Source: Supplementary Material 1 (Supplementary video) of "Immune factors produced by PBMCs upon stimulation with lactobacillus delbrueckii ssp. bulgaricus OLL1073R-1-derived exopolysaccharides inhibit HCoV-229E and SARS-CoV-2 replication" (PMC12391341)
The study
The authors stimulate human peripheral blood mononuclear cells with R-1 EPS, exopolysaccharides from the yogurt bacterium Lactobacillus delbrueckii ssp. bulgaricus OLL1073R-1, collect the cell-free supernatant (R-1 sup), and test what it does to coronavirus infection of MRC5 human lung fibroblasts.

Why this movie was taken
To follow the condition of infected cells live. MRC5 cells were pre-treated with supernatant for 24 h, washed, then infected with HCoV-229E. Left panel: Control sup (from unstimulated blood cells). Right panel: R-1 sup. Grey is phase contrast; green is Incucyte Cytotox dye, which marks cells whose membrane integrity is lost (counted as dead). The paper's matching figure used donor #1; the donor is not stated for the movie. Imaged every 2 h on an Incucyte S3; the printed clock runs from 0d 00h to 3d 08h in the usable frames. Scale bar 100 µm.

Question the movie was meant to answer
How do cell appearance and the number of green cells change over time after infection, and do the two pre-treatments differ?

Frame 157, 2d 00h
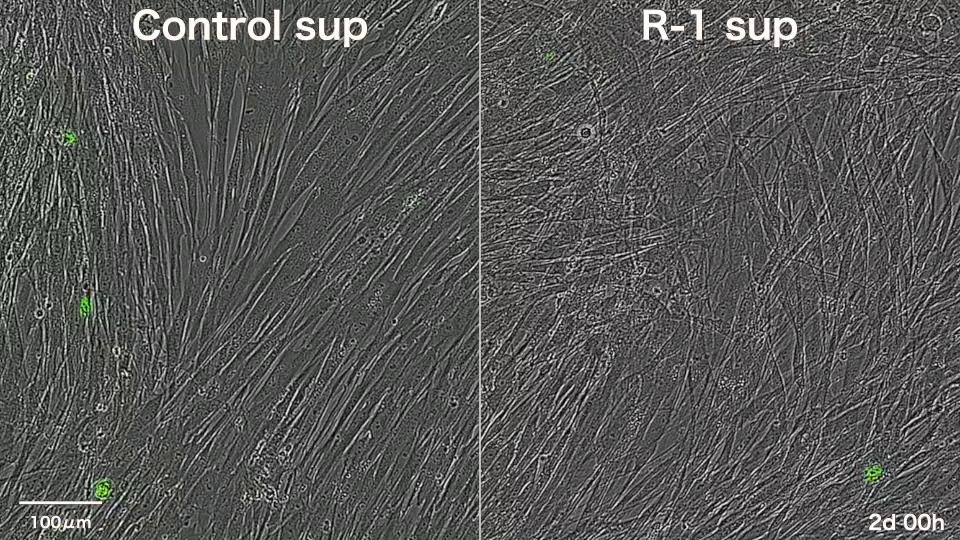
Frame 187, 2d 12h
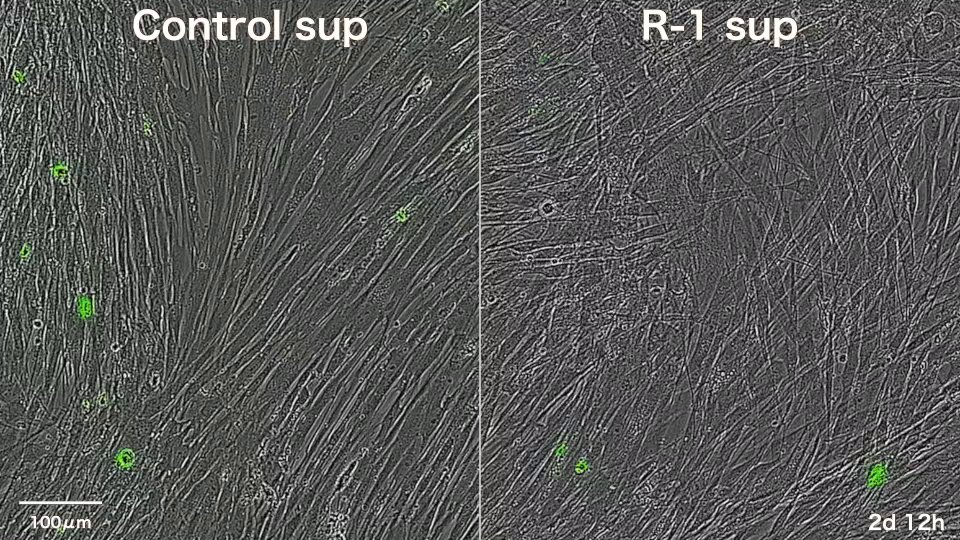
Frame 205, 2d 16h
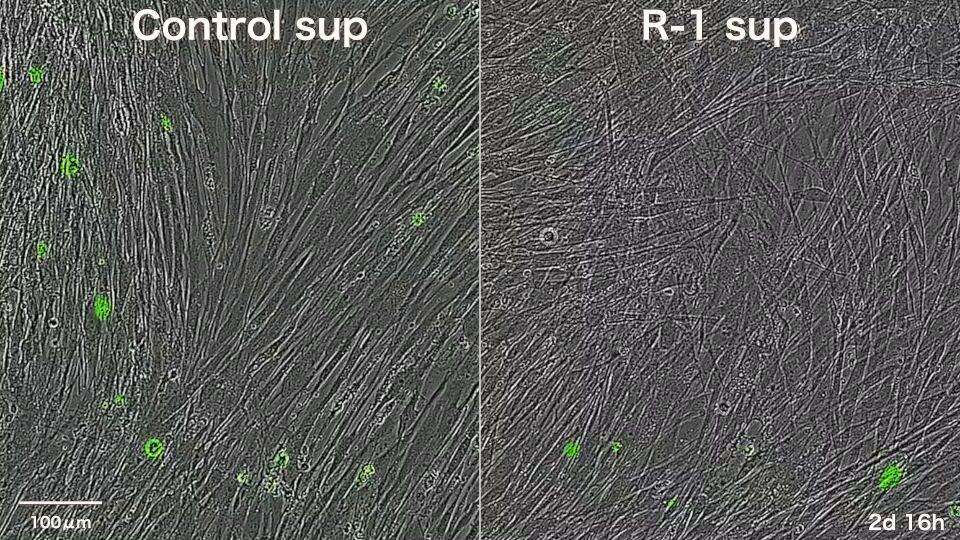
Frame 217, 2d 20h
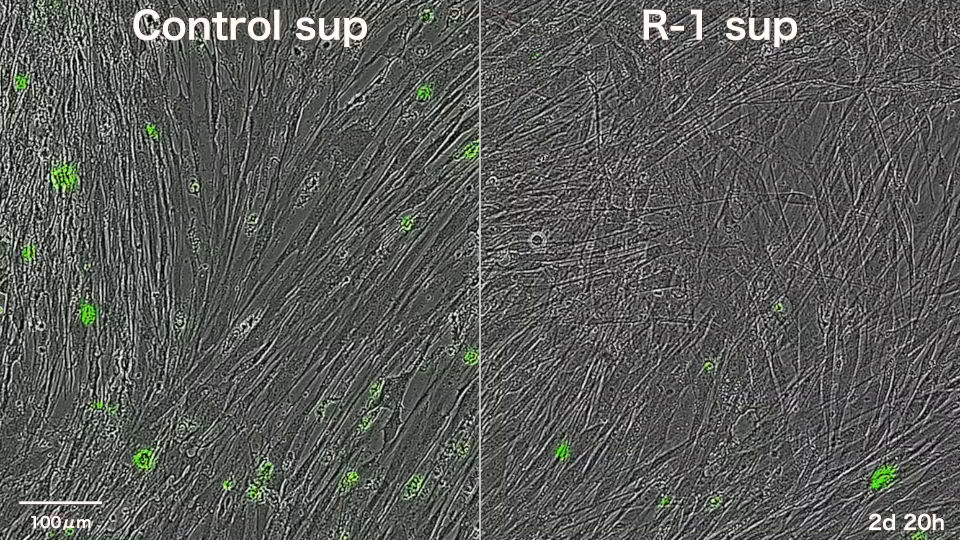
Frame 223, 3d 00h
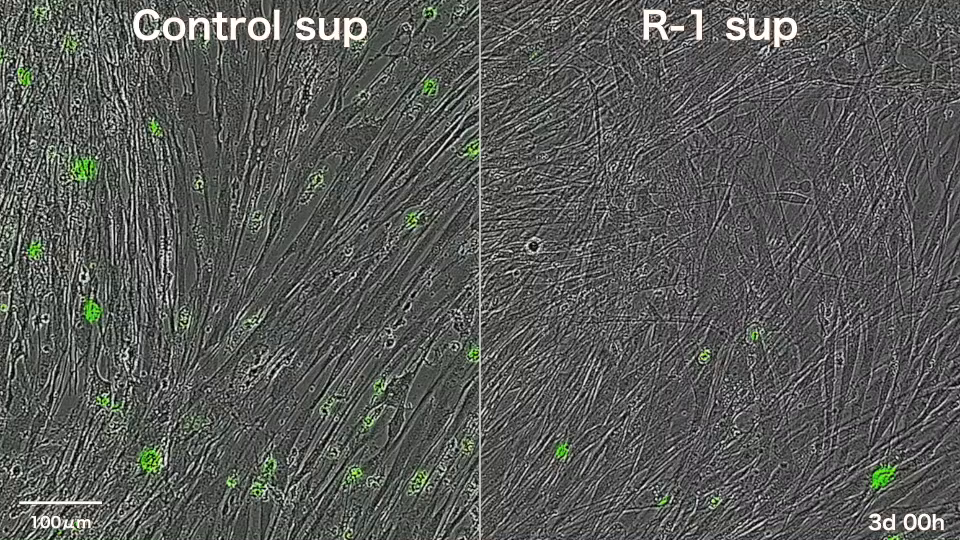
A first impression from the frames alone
R-1 sup flattens the accumulation of deaths and does not just shift it later. Seen: lasting membrane failure starts only about 4 h later after R-1 sup (about 44 h against 40 h), but the curves then take different shapes. By the notes' approximate counts, control positives go from about eight at 60 h to thirteen at 64 h, the mid-twenties by 72 h and about fifty at the end. R-1 stays near five to eight. Inference: if R-1 only delayed an otherwise identical course by a few hours, its count should have climbed steeply before the end, and it does not. This favours fewer productively infected cells, failed second-round spread, or cells that tolerate infection, over a short uniform delay. A delay longer than the movie is still possible.

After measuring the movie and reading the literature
Fewer dying cells: likely delay, not a plateau
Virus-infected lung cells pre-treated with supernatant from yogurt-sugar-stimulated blood cells show far fewer dead cells by 84 hours, but the paper's replicate curves keep rising in all five donors, and for the donor in the movie they follow the control about a day late, so the flat-looking line is not evidence of a lasting block.

In one movie, one field per arm, infected human lung fibroblasts die in rising numbers after control pre-treatment and far less after R-1 supernatant. The first reader saw this correctly: control shows 6 green objects at 60 h, 18 at 72 h and 41 at 84 h, R-1 shows 4, 5 and 6, and the contrast holds at four thresholds.

What the movie cannot do is tell a late curve from a shallow one. On net counts a scaled-down control fits better than a shift; on cumulative counts they tie. The flat R-1 line is partly a counting effect: green sites fade or move while new ones appear. Cumulative R-1 sites go from 3 at 60 h to 13 at 84 h, against 9 to 64 in control.

The reader expected a mere shift to be a few hours, taken from the first one to three dead cells. That short uniform delay is indeed excluded. A delay of about a day is not. The paper's Fig 2E plots this experiment for the movie's donor over eight wells. There the R-1 curve runs 24-25 h behind control at every point read from 68 to 84 h, with a slope at matched count of 1.17 times control, while the R-1/control ratio triples, which constant scaling would not give. Viral RNA also regrows at nearly the control rate after 48 h. Removing the control's pre-existing dead cells makes the lag grow from 20 to 24 h, so the match is good rather than perfect.

The other four donors count against a general rigid shift. Their curves rise too, so a plateau is seen in 0 of 5, but at matched counts they rise at 0.58-0.71 of the control slope, and the lag widens in three of them. Either wells start at different times and the average smears, as their large SDs suggest, or spread is also slower. The published means cannot separate these.

Cause is inferred. Interferon-response genes peak at 6-12 h and fall by 24 h, and blocking JAK during pre-treatment removes protection. Spike-positive area is already reduced at 24 h, but in donor #4. These fit fewer early infections; nobody counted them for donor #1. Tolerance is unlikely because virus itself falls, and R-1 is not toxic to uninfected cells.

So the observation is real and already plotted with better statistics. 'Not just a few hours' delay' stands; 'flattens' fails in 5 of 5 donors, and 'not just a shift' fails for the movie's own donor while holding for the mean curves of the other four. Only that explicit reading is left beyond the text, and it is ordinary.

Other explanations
1. Slower spread as well as a delay. For: shallower matched slope in 4 of 5 donors, widening lag in 3 of 5; net movie counts favour scaling. Against: donor #1 slope is not shallower (1.17). About 50% across donors, about 25% for donor #1; not exclusive with delay.
2. True plateau (deaths stop). Against: all 5 donor curves still rising at the end; cumulative movie sites rising. About 3%.
3. Short uniform delay of a few hours, the alternative the first reader rejected. Against: donor #1 lag about 24 h; end lags 14-23 h in donors #2-#5. About 2%: the reader was right to reject this.
4. Tolerance: infected cells die less. Against: viral RNA lower in 5 of 5 donors at 48 h (Fig 2H) and spike area lower in donor #4. Death per infected cell is not measured. As main cause about 5%.
5. Field sampling, density, display. One field per arm; gaps in control; slightly greener control background. Cannot explain the 8-well result; can make this field look flatter. As main cause of the contrast about 3%. R-1 toxicity is not seen in uninfected cells (WST-1, 5 of 5 donors).

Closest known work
Nearest: PMC12391341 (opened; source). Same experiment, same curves with replicates. Left over: only the explicit reading of those curves as a lag of about 24 h in donor #1 and lag plus shallower slope in the others.
PMC11218498 (opened in part): HCoV-229E causes increasing cytopathic effect in MRC-5 from day 3; no pre-treatment.
PMC12802182 (opened in part): 229E infects about 90% of MRC-5 by 48 h at MOI 1, cytopathic effect after 48 h; no such pre-treatment in the passages read.
PMC10580916 (search abstract only, not opened): added interferon slowed measles infectious-centre growth in airway cells; a lead, different virus and timing.

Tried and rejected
A rigid shift for all donors: tested by matched-level slopes, rejected in 4 of 5. Constant scaling for donor #1: rejected by a ratio that triples. Shift against scale on the movie: undecided. First-death lag as the expected shift: rejected, one to three cells. My earlier statement that the gap widens in all of donors #2-#5 was wrong: the lag widens in #2-#4, not #5. Figures were not on disk, so curves are hand-read pixels. Six other literature searches found no closer case.

